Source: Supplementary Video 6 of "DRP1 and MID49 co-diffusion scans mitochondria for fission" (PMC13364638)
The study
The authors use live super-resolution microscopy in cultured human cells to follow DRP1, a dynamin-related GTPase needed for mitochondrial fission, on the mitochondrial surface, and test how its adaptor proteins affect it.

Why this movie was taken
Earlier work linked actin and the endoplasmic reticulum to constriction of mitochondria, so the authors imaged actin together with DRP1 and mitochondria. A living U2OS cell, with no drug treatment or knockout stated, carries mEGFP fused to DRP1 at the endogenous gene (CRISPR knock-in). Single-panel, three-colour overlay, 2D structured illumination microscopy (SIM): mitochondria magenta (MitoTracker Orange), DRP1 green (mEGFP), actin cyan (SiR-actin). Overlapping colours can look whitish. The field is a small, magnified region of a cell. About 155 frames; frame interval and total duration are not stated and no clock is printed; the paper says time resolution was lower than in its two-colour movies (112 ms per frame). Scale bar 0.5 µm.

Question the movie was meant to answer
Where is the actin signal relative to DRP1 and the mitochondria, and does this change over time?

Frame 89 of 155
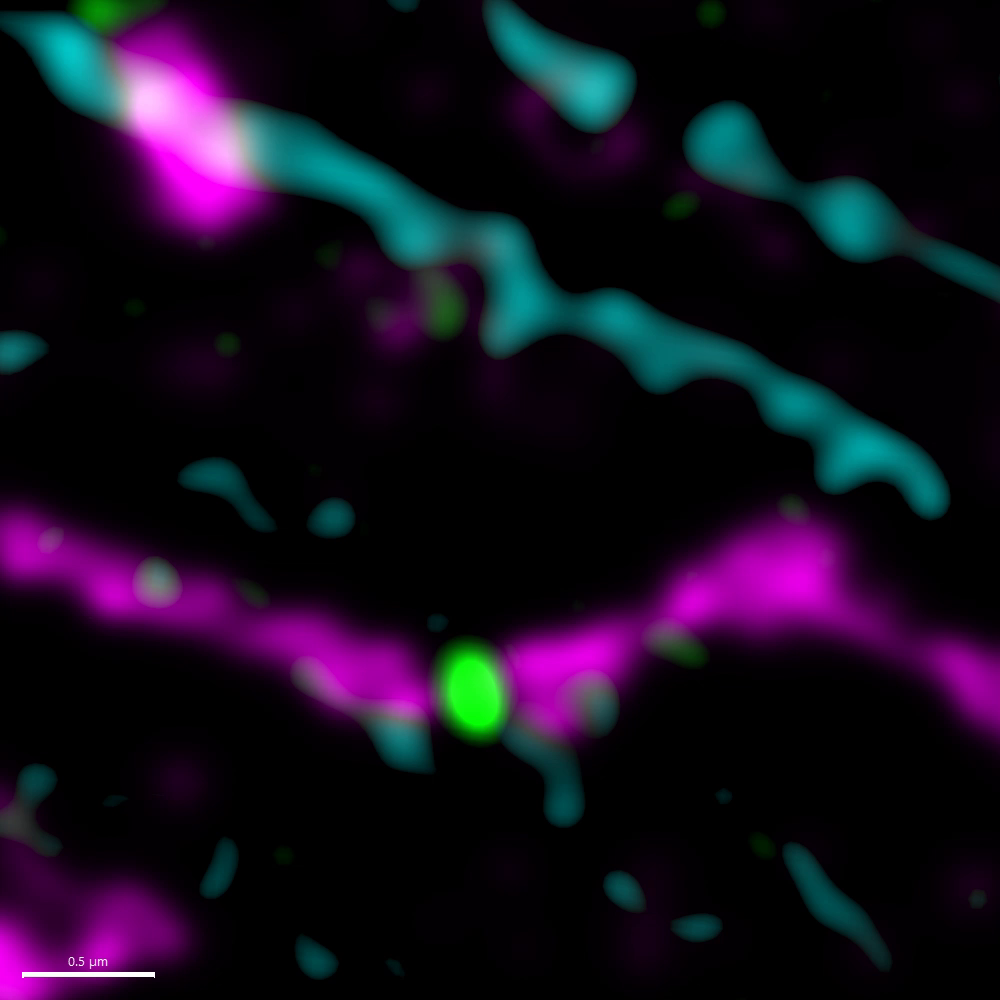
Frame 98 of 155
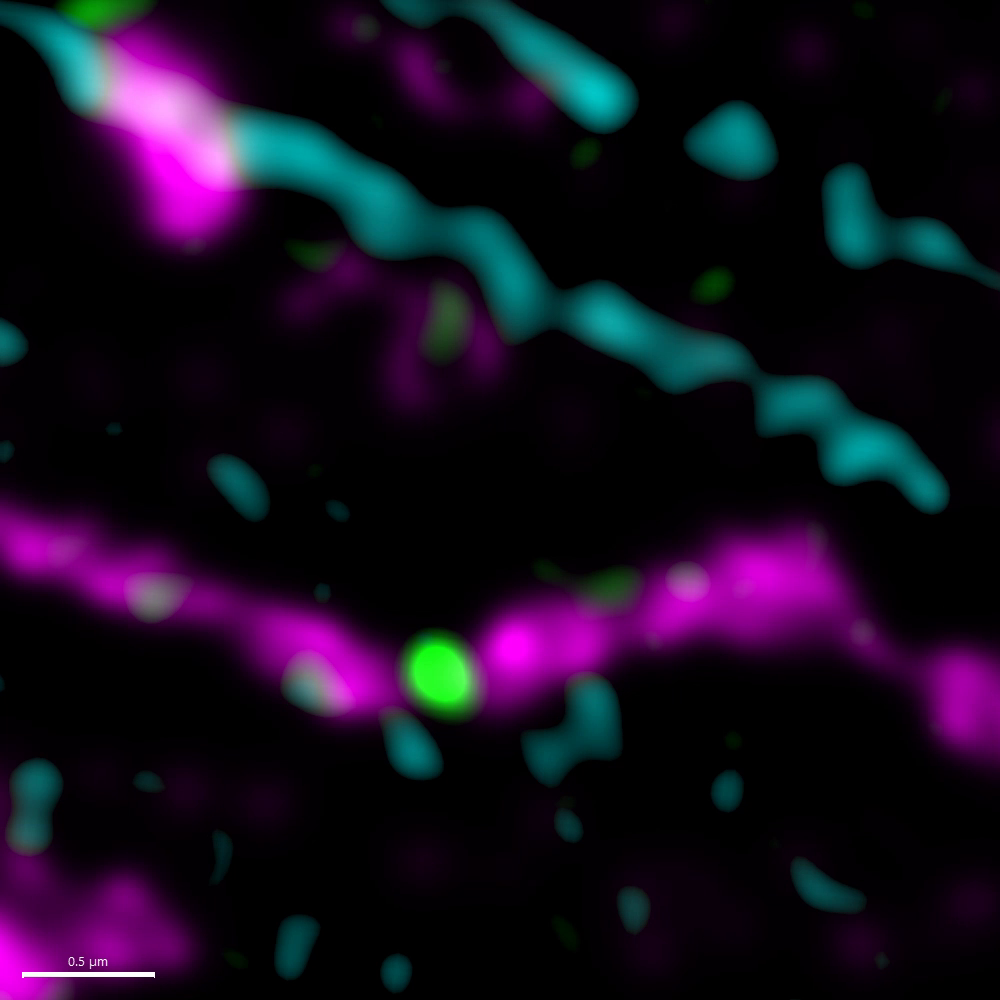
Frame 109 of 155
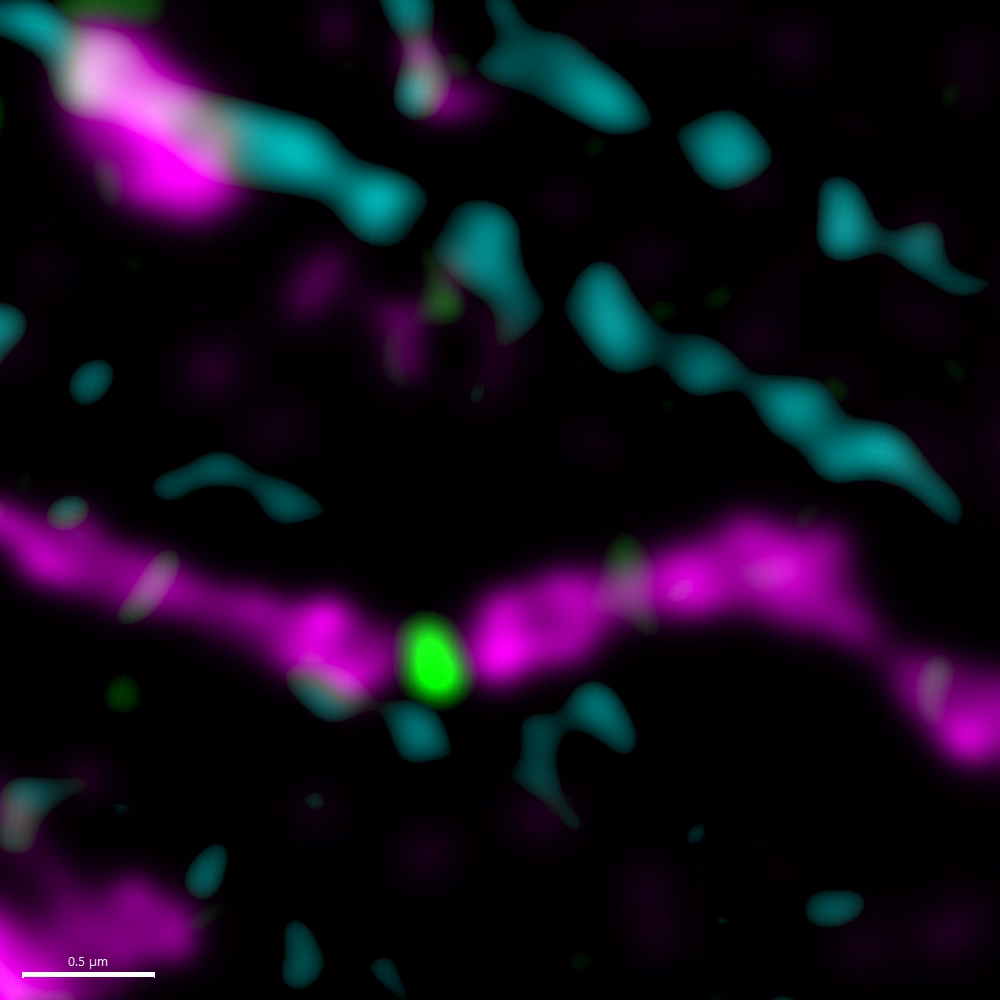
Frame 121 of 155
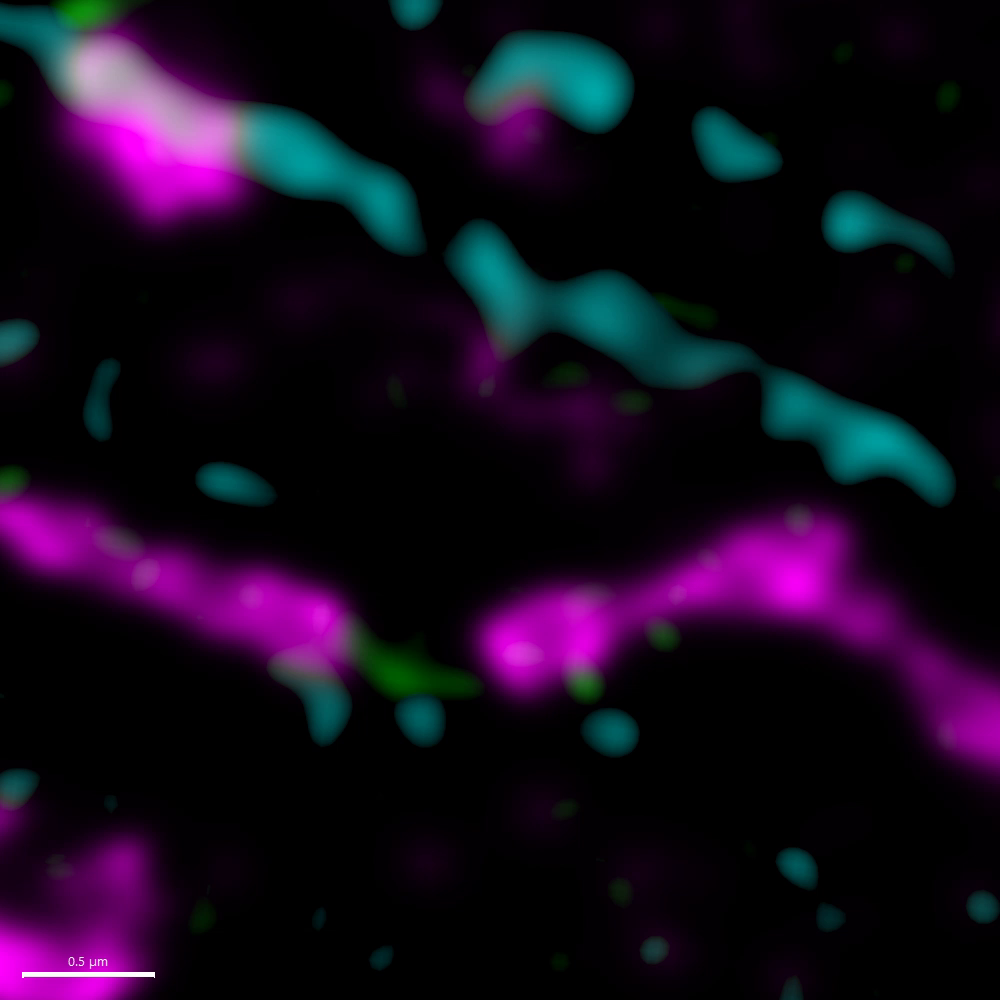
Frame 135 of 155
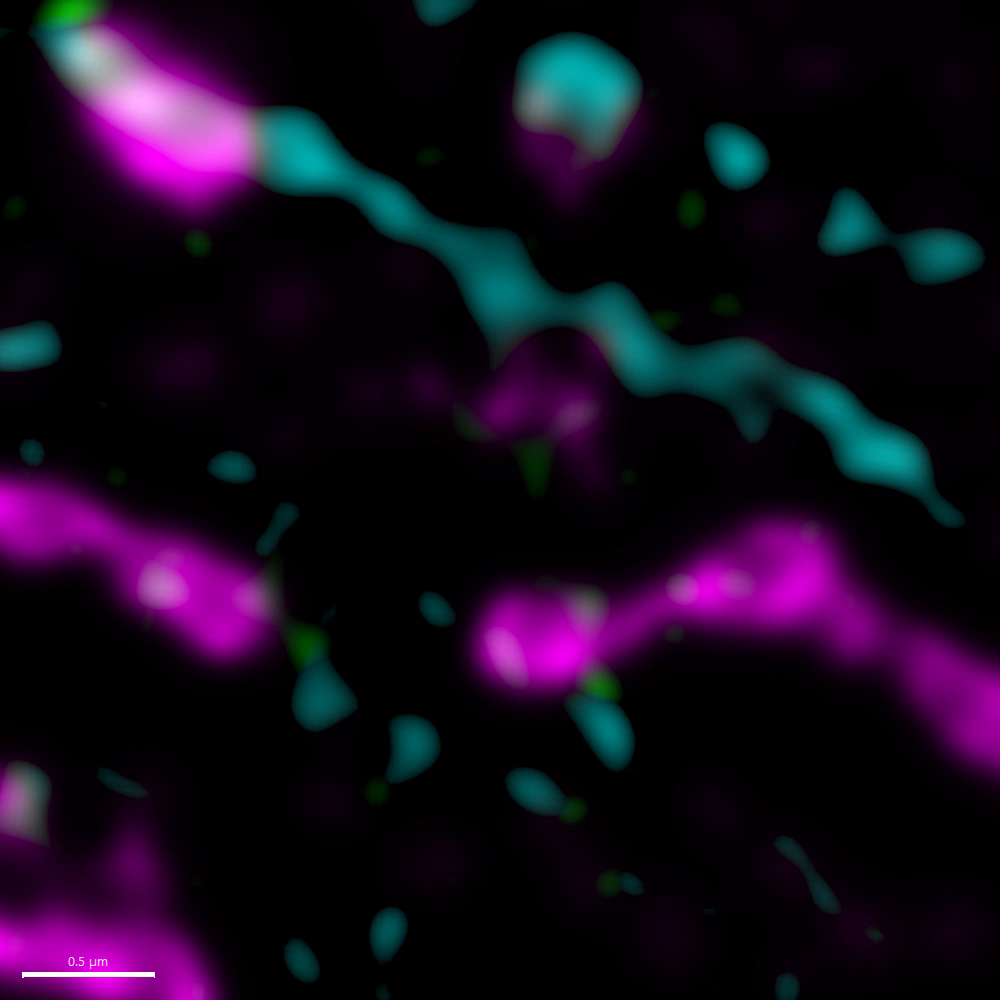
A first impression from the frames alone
A DRP1 cluster appears to pass around the tubule, from upper edge to crosswise to lower edge, just before and during separation of the main site. Seen: the second DRP1 cluster lies along the upper edge at 97-102, crosses the tubule at 105-111, and is replaced by foci on the lower edge at 115-121. On the left half, a round DRP1- or actin-positive spot at 102 becomes an oblique stripe across the tubule at 106-111, in the same window. The main neck gives way at about 113-114. The notes treat this as a collar that dispersed. An alternative is that the cluster moved around the circumference, or that the tubule rolled about its long axis. Established: dynamin helices can twist membrane tubes during GTP hydrolysis. Inference: torsion building up or being released at the stalled neck could rotate the flanking tubule, or DRP1 could migrate around it. Independent loss and arrival of clusters is the simpler alternative.

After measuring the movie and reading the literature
DRP1 cluster stretches around a mitochondrion near fission
In one event, a patch of the division protein DRP1 stretched from one side of a mitochondrial tube to the other shortly before the tube split nearby; this resembles the wandering motion the source paper already reports, and nothing here shows that the tube twists.

DRP1 divides mitochondria by assembling around a narrow neck. The first reader noticed that, as the main neck was about to break, a second DRP1 cluster to its right seemed to pass from the upper edge, across the tubule, to the lower edge, and wondered whether the tubule was twisting. A twist needs a fixed mark on the outer membrane; none exists here, so it cannot be tested directly.

The movement is real, for one cluster in one movie. It sits on the upper rim at frame 97 (51 px above the axis), sinks steadily, forms one band touching both rims at 109-112, and ends on the lower rim by 115. Every frame's object overlaps the one before, so the upper cluster did not simply vanish before a lower one appeared. It stretched and lost its upper end. Two caveats: over the mitochondrion DRP1 cannot be separated from actin by colour, and peak signal halved mid-crossing, so growth below with loss above remains open.

Two details change. Only the right of the two lower foci continues the band; the left appears unconnected at frame 112. And the left-hand 'comparison' stripe is actin: the overlay shows the brightest channel, and there blue follows green as on the actin cable.

Torsion is not supported. The shift began by about frame 103, while the magenta gap widened from 113. The same segment carried a DRP1 object that reached across and returned within frames 1-25, without fission. A neighbouring spot moved much less, but in the same direction and of unknown identity, so it is weak evidence.

In other movies, 2 of 19 tracks in Video 2 crossed between flanks, long before its break; 17 did not. In Video 3 a cluster went from upper edge through a crosswise band to the lower edge more than 100 frames before fission, but it absorbed an object already on the lower edge. Crossing is thus an occasional DRP1 behaviour that does not need a nearby fission; merging contributes to some cases.

The best explanation is mobile DRP1 wandering around the tubule, with material possibly gained and lost on the way (inference). Rotation around the axis is the source paper's main result, supported in 3D. The authors say this slower movie cannot support analysis of scanning, so the event is unplotted. Ji et al. 2015 had already described Drp1 puncta that distort, split into strands and appear to encircle mitochondria. What remains is one coincidence with fission, which would matter only if crossings clustered before many separations.

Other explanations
1. Gain below with loss above, or merger with newly arrived DRP1: about 20%. For: the second lower focus arrived unconnected at f112; signal not conserved; Video 3 shows a merger. Against: an unbroken object at f109-112. Conserved material would have to be shown in a separate DRP1 channel, which is not available.
2. Rigid roll or torsion of the tubule: about 4%. Against: movement began by about f103, before the gap opened; excursions occur without fission; the neighbouring spot moved -20 to +9 px while the cluster went -51 to -6 (f97-109). That last comparison is weak: the spot never rises above magenta (0 pixels in 10 frames), so it may be actin, and it did move in the same direction as the cluster. Not excluded: the other candidate landmark was too faint (set C).
3. Display, focus or reconstruction artefact: about 4%. No splices; a green object stands clear of magenta at both edges. Maximum blending did cause the mistaken left-hand comparison.

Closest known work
PMC13364638 (source, passages and figures opened): nearest. Same protein, cell line and motion around the tubule, in 2D and 3D. What is left: one unanalysed example beside a fission site in the actin movie, moving by stretching.
PMC4755738 (Ji et al. 2015, passages opened): 3D-SIM motile Drp1 puncta 'appear to distort as they translocate, periodically separating into strands' and 'appear to encircle the mitochondrion to a significant degree', resolution not definite; also merging puncta. Same stretching, splitting and merging; differs in not following an edge-to-edge passage beside a breaking neck.
PMC5780043 (dynamin-amphiphysin helices, HS-AFM; only the abstract opening seen): in vitro rearrangement; no bearing on mitochondrial rotation here.

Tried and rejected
Additive unmixing (C = B - R) called the left stripe DRP1; rejected once the cable overlap showed maximum blending. Colour identity of the neighbour spot: undecidable, 0 usable pixels in 10 frames, so it is only weak evidence against a roll. Rim spot on the right swelling as a landmark: too faint and intermittent. Spot at ~610,705: tube limits ran to the window edge, not used. Left actin offset (-12, +18, -19, +14 px over f86-122): swings back and forth, possibly with a change of object near f112, so it is not used as a rotation test. Video 3 as a clean repeat: rejected after a check showed a merger. Peer review text extraction failed, replaced by page images. First array load ran out of memory.

